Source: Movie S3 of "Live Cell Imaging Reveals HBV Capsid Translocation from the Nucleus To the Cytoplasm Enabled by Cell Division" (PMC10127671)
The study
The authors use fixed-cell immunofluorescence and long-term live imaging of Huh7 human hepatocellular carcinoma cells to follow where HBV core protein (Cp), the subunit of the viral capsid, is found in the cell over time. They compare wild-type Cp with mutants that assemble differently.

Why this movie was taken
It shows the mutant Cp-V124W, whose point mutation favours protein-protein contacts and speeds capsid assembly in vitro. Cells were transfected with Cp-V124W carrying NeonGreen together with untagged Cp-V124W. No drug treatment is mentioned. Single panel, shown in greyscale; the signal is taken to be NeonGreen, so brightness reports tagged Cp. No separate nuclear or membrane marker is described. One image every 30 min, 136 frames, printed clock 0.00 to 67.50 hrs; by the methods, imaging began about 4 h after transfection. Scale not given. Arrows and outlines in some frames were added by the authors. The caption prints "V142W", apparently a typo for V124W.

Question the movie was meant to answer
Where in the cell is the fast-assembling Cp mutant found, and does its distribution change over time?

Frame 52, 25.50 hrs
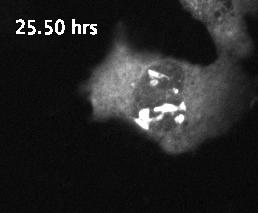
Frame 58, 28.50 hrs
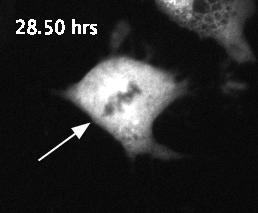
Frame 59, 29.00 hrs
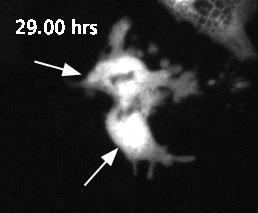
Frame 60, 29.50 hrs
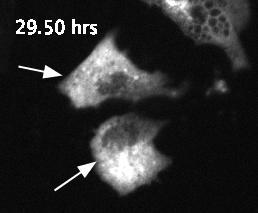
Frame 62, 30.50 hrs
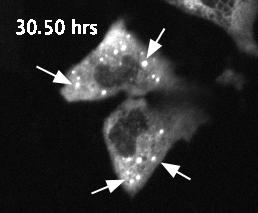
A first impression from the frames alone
Large, saturated, angular nuclear Cp bodies dissolve almost completely in one or two 30-min intervals. Seen: large bars and branched bodies persist until 27.5 h, nearly all are gone at 28 h, and Cp fills the cell at 28.5 h. For an assembly-favouring mutant one might expect stable aggregates. Inference: much of this Cp is held by a reversible scaffold (nucleolus, RNA or phosphate-sensitive tail contacts) and not by its strengthened dimer contacts alone. The bodies could still release intact capsids, which would look diffuse.

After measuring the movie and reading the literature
Bright viral-protein nuclear bodies dissolve as cell divides
In the one dividing cell that could be followed, large bright nuclear bodies of a fast-assembling hepatitis B capsid protein, present for some 20 hours, almost all vanished within one 30-minute step at the start of division and the protein spread through the cell, as the authors themselves reported.

What cannot be decided comes first: there is no live nucleolar marker, kinase inhibitor, z-stack or capsid-specific stain of a mitotic cell, so why the bodies dissolve, and whether capsids fall apart, is untested.

What is seen is clear but rests on one cell and one division. Hepatitis B core protein with the assembly-favouring V124W change gathers in nuclear bodies that are measurable from 5.5 h and grow for some 20 hours, while changing shape. At 27.5 h there are 12 bodies covering 856 px; at 28.0 h one 4-px spot passes the same test, with about two faint remnants visible by eye. Whole-cell signal is kept, within +6 to +9%, and the cell's median brightness rises from 93 to 163 as it rounds. A sharp chromosome plate argues against lost focus. Display clipping prevents any estimate of the amount released.

The simplest reading is that the bodies sit on nucleoli and disperse when nucleoli come apart in mitosis. The authors show overlap with nucleophosmin in fixed cells, and host nucleolar proteins behave this way. Several results do not fit neatly. Core protein forms no bright rim on chromosomes. In the wild-type movie the nuclear signal dimmed before the cell rounded. Another group reads nucleolar wild-type protein as dimer. Dilution of core protein itself is unlikely because its diffuse level rose, but dilution of a nuclear partner is possible.

The first reader's inference of a reversible scaffold is reasonable, not shown. The contrast with strengthened dimer contacts is weak, since a body may be intact capsids loosely held. Dark daughter nuclei hint at retained assembled protein, compared by eye with the dimer-only mutant, but my automatic ratio did not separate the two.

Later, round cytoplasmic puncta appear from 29.5-30 h and fade as small nuclear dots emerge. This resembles nucleolar-derived foci, but automatic counting failed.

No other movie tests the finding: 0 of 2 contain a dividing cell with such bodies. One wild-type neighbour kept annular bodies for about a day.

The source paper already reports the event: structures 'dissipated', and the dissociation from nucleoli during division was 'remarkable' and complete (Fig. 6B). Figs. 4, 5 and 7 were also checked. New beyond print are only the one-frame timing, the retained signal and the dissolve-first order in a single cell.

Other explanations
1) Mitotic phosphorylation of Cp's tail or of its partner directly loosens RNA contacts: about 20%, may co-occur. For: tail phosphorylation tunes nucleic-acid contact (PMC7412469, search opening only). Against: untested; 30-min sampling cannot separate it from nucleolar breakdown.

2) Dilution or mixing of nuclear contents dissolves a concentration-dependent body: about 15%. For: coincides with mixing. Against: diffuse Cp around the former bodies rises, not falls: nucleoplasm 84 in two discs at f56 versus cell median 129 at f57. But pre-mitotic cytoplasm was 90 on the right and 171 on the left, so nucleoplasm was only slightly dimmer than the right side, and dilution of a nuclear RNA or partner is not excluded.

3) True capsid disassembly to dimers: about 8%. For: diffuse look. Against: released intact capsids look the same; visual nuclear exclusion in daughters, not confirmed by my ratio.

4) Artefact (focus, display, splice): about 2%. Against: continuous clock, sharp chromosomes, signal kept. Authors' nuclear MFI falls within the boxed division window, though a fixed circular ROI does not itself report bodies. For: no z-stack, clipped display.

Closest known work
Nearest: PMC10127671 (source, opened): same event in the same movie and the same nucleolar reading. Left as new: only one-frame timing, retained signal and dissolve-then-puncta order, in one cell.
PMC8545122 (opened in passages): WT and Y132A Cp in nucleoli of fixed cells; nucleolar Cp read as dimer; V124W mainly cytoplasmic. No mitotic dissolution found in the passages read.
PMC4032110 (opened in passages): host nucleolar proteins leave the nucleolus in mitosis, coat chromosomes, form nucleolar-derived foci at exit in some cell lines. Same kind of cycle; Cp shows no rim here.
Search openings only, not opened: PMC7412469, PMC3219723, PMC10878513 (tail phosphorylation), PMC9106583 (Ki-67 mitotic phosphorylation), PMC5907649, PMC11462251 (drug-induced nuclear Cp aggregates).

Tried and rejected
First body measurements counted the authors' arrows; replaced by a check. Two automatic puncta counters failed: 45-46 'strict spots' at f56-58 alike, so they miss the visible change; puncta by eye only. Chromosome-rim test: no rim, no positive control. WT neighbour trace: fixed box on a moving cell, values 0-290 px, not used. Automatic nucleus/cytoplasm ratio could not tell V124W from Y132A, so my earlier claim that daughter nuclei prove assembled Cp is reduced to a visual hint. In a check frames 54 and 56 include arrows and are not used. Ten searches found no closer report than the source.

